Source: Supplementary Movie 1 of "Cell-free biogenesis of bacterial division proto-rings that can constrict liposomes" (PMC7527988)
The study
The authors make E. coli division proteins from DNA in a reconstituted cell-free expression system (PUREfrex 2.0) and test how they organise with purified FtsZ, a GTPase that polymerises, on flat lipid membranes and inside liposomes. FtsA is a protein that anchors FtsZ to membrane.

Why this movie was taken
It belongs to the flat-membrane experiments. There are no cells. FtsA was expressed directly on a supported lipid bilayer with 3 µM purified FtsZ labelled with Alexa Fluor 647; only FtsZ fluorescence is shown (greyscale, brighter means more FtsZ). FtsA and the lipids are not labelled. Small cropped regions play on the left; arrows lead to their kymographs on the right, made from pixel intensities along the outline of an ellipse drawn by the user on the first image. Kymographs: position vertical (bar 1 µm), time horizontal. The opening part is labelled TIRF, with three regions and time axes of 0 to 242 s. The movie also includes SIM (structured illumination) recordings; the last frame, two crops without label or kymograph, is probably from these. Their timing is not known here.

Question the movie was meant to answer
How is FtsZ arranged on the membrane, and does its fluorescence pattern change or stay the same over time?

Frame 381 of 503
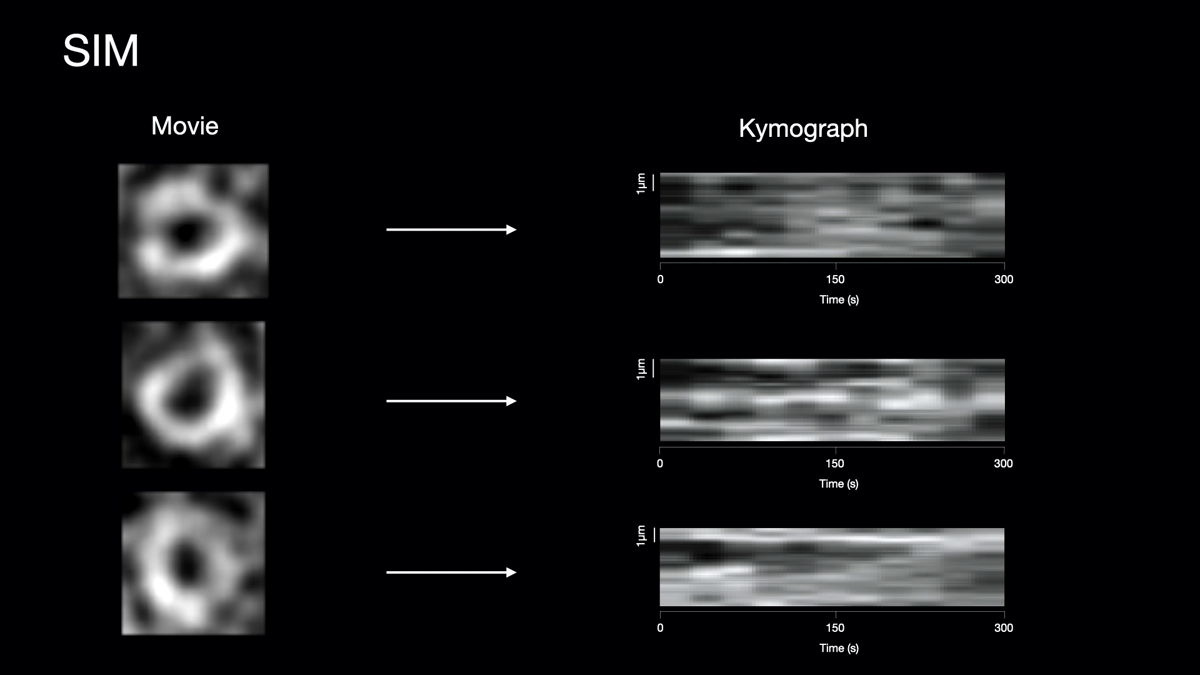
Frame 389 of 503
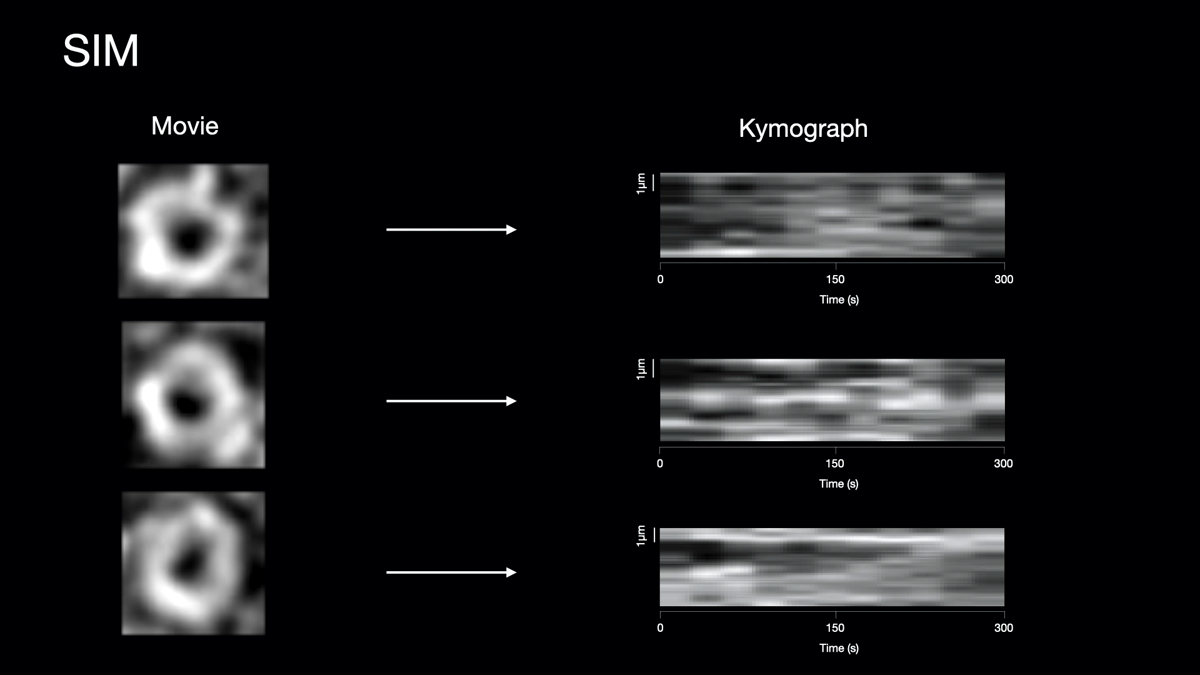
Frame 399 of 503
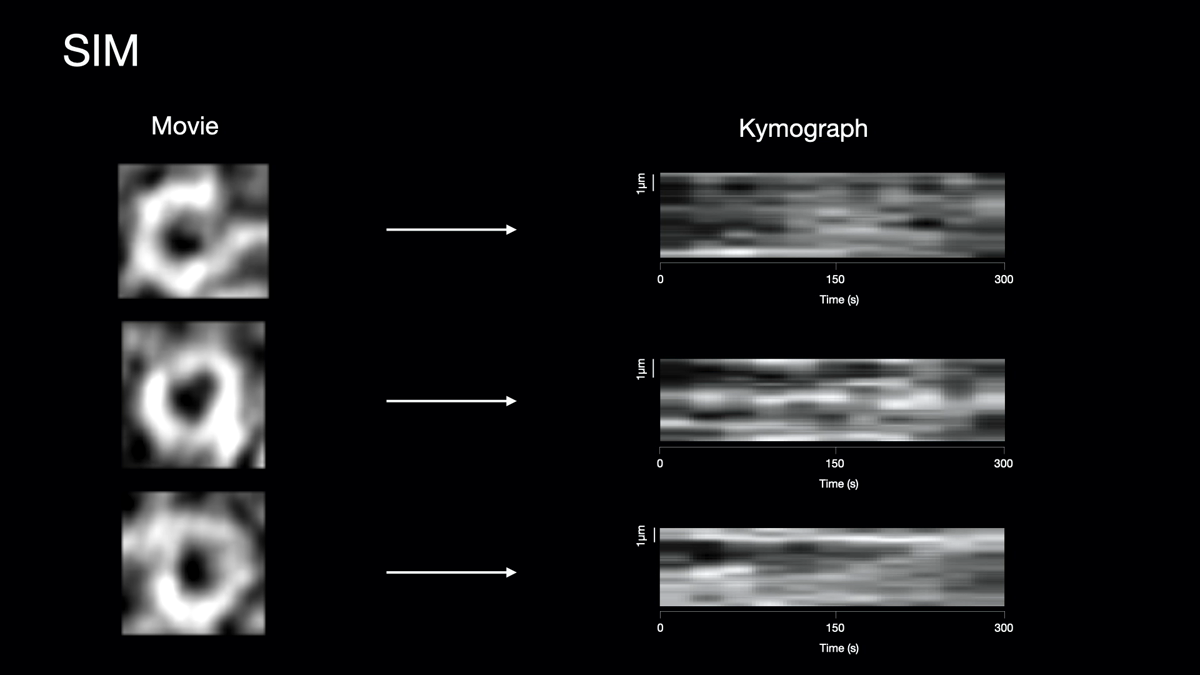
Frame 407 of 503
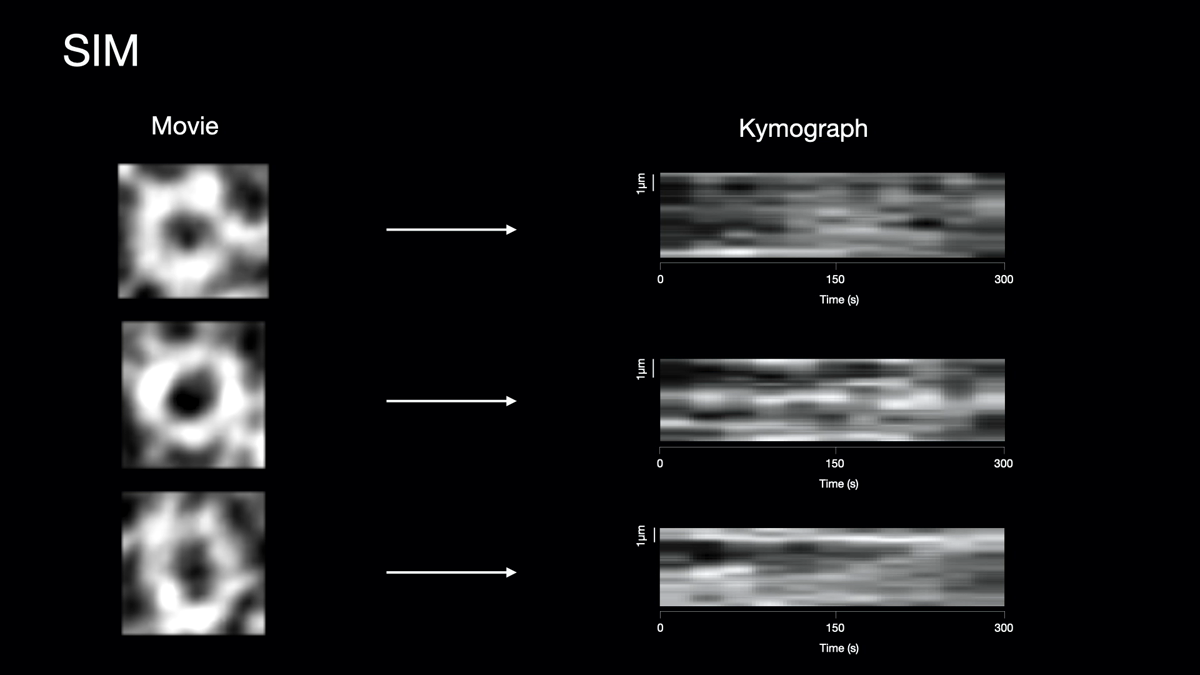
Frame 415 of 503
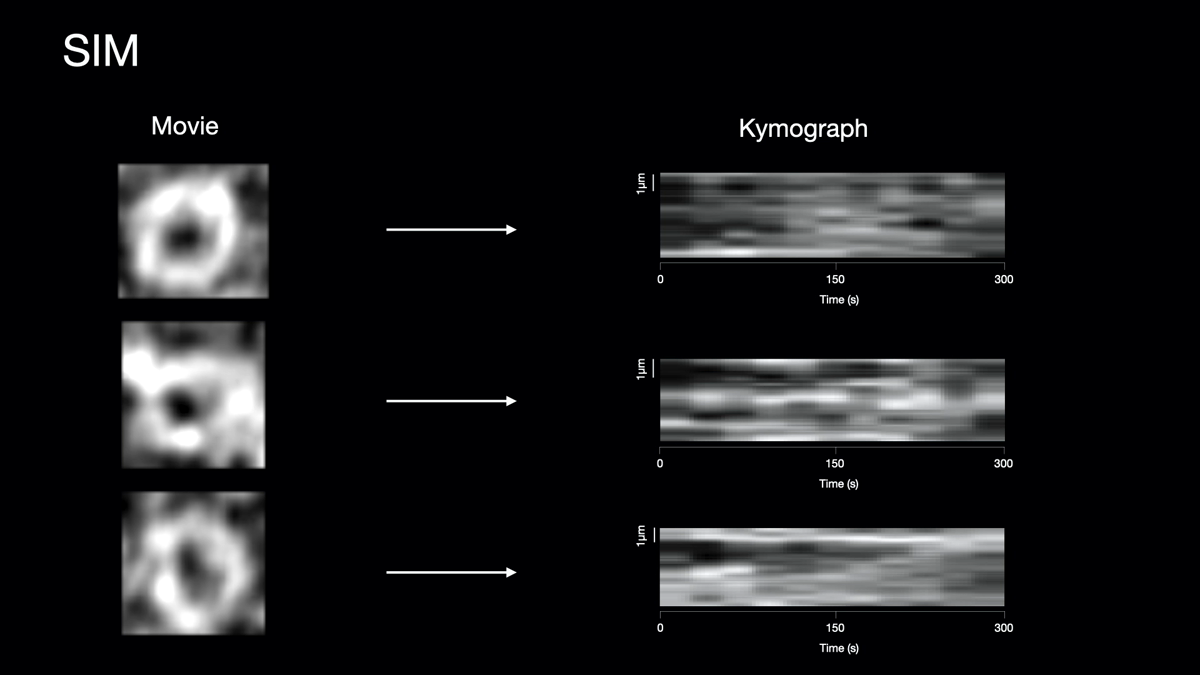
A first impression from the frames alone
SIM clips and kymographs run in opposite time order, so FtsZ rings may be assembling from a network instead of dissolving into one. Frames and earlier notes: the three SIM kymographs match their clips only if one is reversed. As played, closed rings (frame 381) become less regular, and the middle one ends as a bundle crossing a hazy former centre (467-473). In kymograph order, bundles would curl up and close around a clearing centre. These are opposite biological stories, maturation or breakdown. The outlines fit the first image played, which favours clip order but does not settle it.

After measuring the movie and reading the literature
SIM kymographs are printed backwards in time
In this movie of FtsZ rings on a membrane, all three super-resolution (SIM) kymographs run backwards relative to the clips beside them. This is most likely a plotting slip rather than evidence that rings are assembling instead of falling apart.

FtsZ anchored by FtsA on a flat bilayer makes micrometre-sized rings that constantly exchange subunits. Filmed in reverse, assembly would look like breakdown, so order matters. The first reader noticed that the SIM clips and their kymographs seem to run in opposite directions. Raw timestamps, the decisive test of which is right, are not available.

The relative reversal is real in 3 of 3 SIM rows. Each clip holds 11 images and each kymograph 11 blocks. Remaking the kymographs with ellipse, start point and direction left free, the reversed clip correlates at 0.95, 0.97 and 0.98, the forward clip at only 0.54, 0.67 and 0.74. Reversed order far exceeds 300 random orders, and wrong pairs do not match. With no order assumed, the search still returned exactly 11 down to 1 in all three. The only TIRF row that can be tested, 1 of 3, came out forward (0.93 against 0.55) with the same spatial layout. The other two TIRF rows share one identical kymograph that matches neither clip convincingly.

Which side is right is inferred. Methods say the ellipse was drawn on the first image. The ring follows the recovered ellipse better in clip image 1 than image 11 in 3 of 3 rings, but rim contrast at the ellipse separates them in only 2 of 3, and images 2-4 fit about as well as image 1. This favours clip order as true time, with the SIM kymographs flipped at plotting. It would fail if the whole stack had been reversed before analysis. Neither bleaching nor rotation sense gave a usable clock.

In clip order, 2 of 3 rings lose their clear centre and one keeps it. Why is untested. Rings chosen for looking complete should look less complete at other times even in a steady state. Subunit half-times of 7-8 s in related samples, with Ficoll or ZapA, suggest much exchange between SIM images about 30 s apart. Elsewhere such rings open, fuse and close back (PMC5979038), or persist 5-6 min beside moving bundles (PMC10709145). Neither net assembly nor net disassembly is shown here.

The paper says the bundles are dynamic and the kymographs lack treadmilling features; I found no mention of the mirror or the duplicate. The assembly reading is not supported. What remains is a presentation error worth correcting, because a direction or sequence read from these SIM kymographs would probably be backwards.

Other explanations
- SIM clips play backwards, kymographs are true, rings assemble (about 11%). For: nothing positive; a stack reversed before analysis would carry the ellipse with it. Against: ellipse fit to early clip images, 3 of 3 by ridge spread, 2 of 3 by contrast.
- Matching is chance or flexible fitting (under 1%). Against: random-order null and wrong pairs, order-free search, forward TIRF control.
- Kymographs rotated by 180 degrees or belonging to other rings (about 1% for SIM). Against: same layout as TIRF row 1 and own-clip specificity. The layout argument rests on one TIRF row.
- Given clip order, real breakdown by photodamage or GTP depletion versus selection plus ordinary turnover: not separable with three rings and no unselected field. Supplementary Note 1 blames movie quality and describes attempts to improve fluorophore stability, so photodamage is possible.

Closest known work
- PMC5979038 (opened, passages read), nearest: FtsZ-YFP-mts on flat bilayers. Early closed rings are highly unstable; they open, fuse with neighbours or close back, then thicken. Same: ring opening and closing. Differs: fusion protein instead of FtsA, timed from GTP addition.
- PMC10709145 (opened, passages read): FtsA-anchored FtsZ rings persist around 5-6 min beside moving bundles; order is lost above 3 µM FtsZ. Same: timescale and ring/bundle coexistence. Differs: purified FtsA, TIRF and STED.
- PMC9262947 (opened, passages read): same group, similar FtsA-FtsZ rings; no ring time order in the passages read.
- PMC9098913, PMC6016244, PMC7320174: not opened, search openings only.
What is left as new: only the presentation errors in this movie, not biology.

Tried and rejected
- Bleaching as a clock: regression slopes flat. Clip mean rises in clip order (108 to 152, 101 to 152, 114 to 147), as it does in all three TIRF clips, but high-frequency noise rises in TIRF row 1 and falls in rows 2-3. Not usable.
- Rotation sense as a clock: the three SIM rings disagree in clip order (median asymmetry +0.21, +0.04, -0.09).
- TIRF row 1 shows a clockwise shift (0.345 at 24 s lag; 0 of 80 random circles reached it), but rows 2 and 3 do not stand out (29% and 15% of random circles reached theirs). 1 of 3, overlapping controls: a lead only.
- 180 degree rotation: considered after a check, rejected after a check.
- My first order-free test was circular; replaced by a check.
- My first statement that crops match ellipses within 1.5 px was too tight; measured at up to 3.1 px.
- Checks failed on coding errors. Source passages were read beside the first measurements, so the order was not strictly blind.

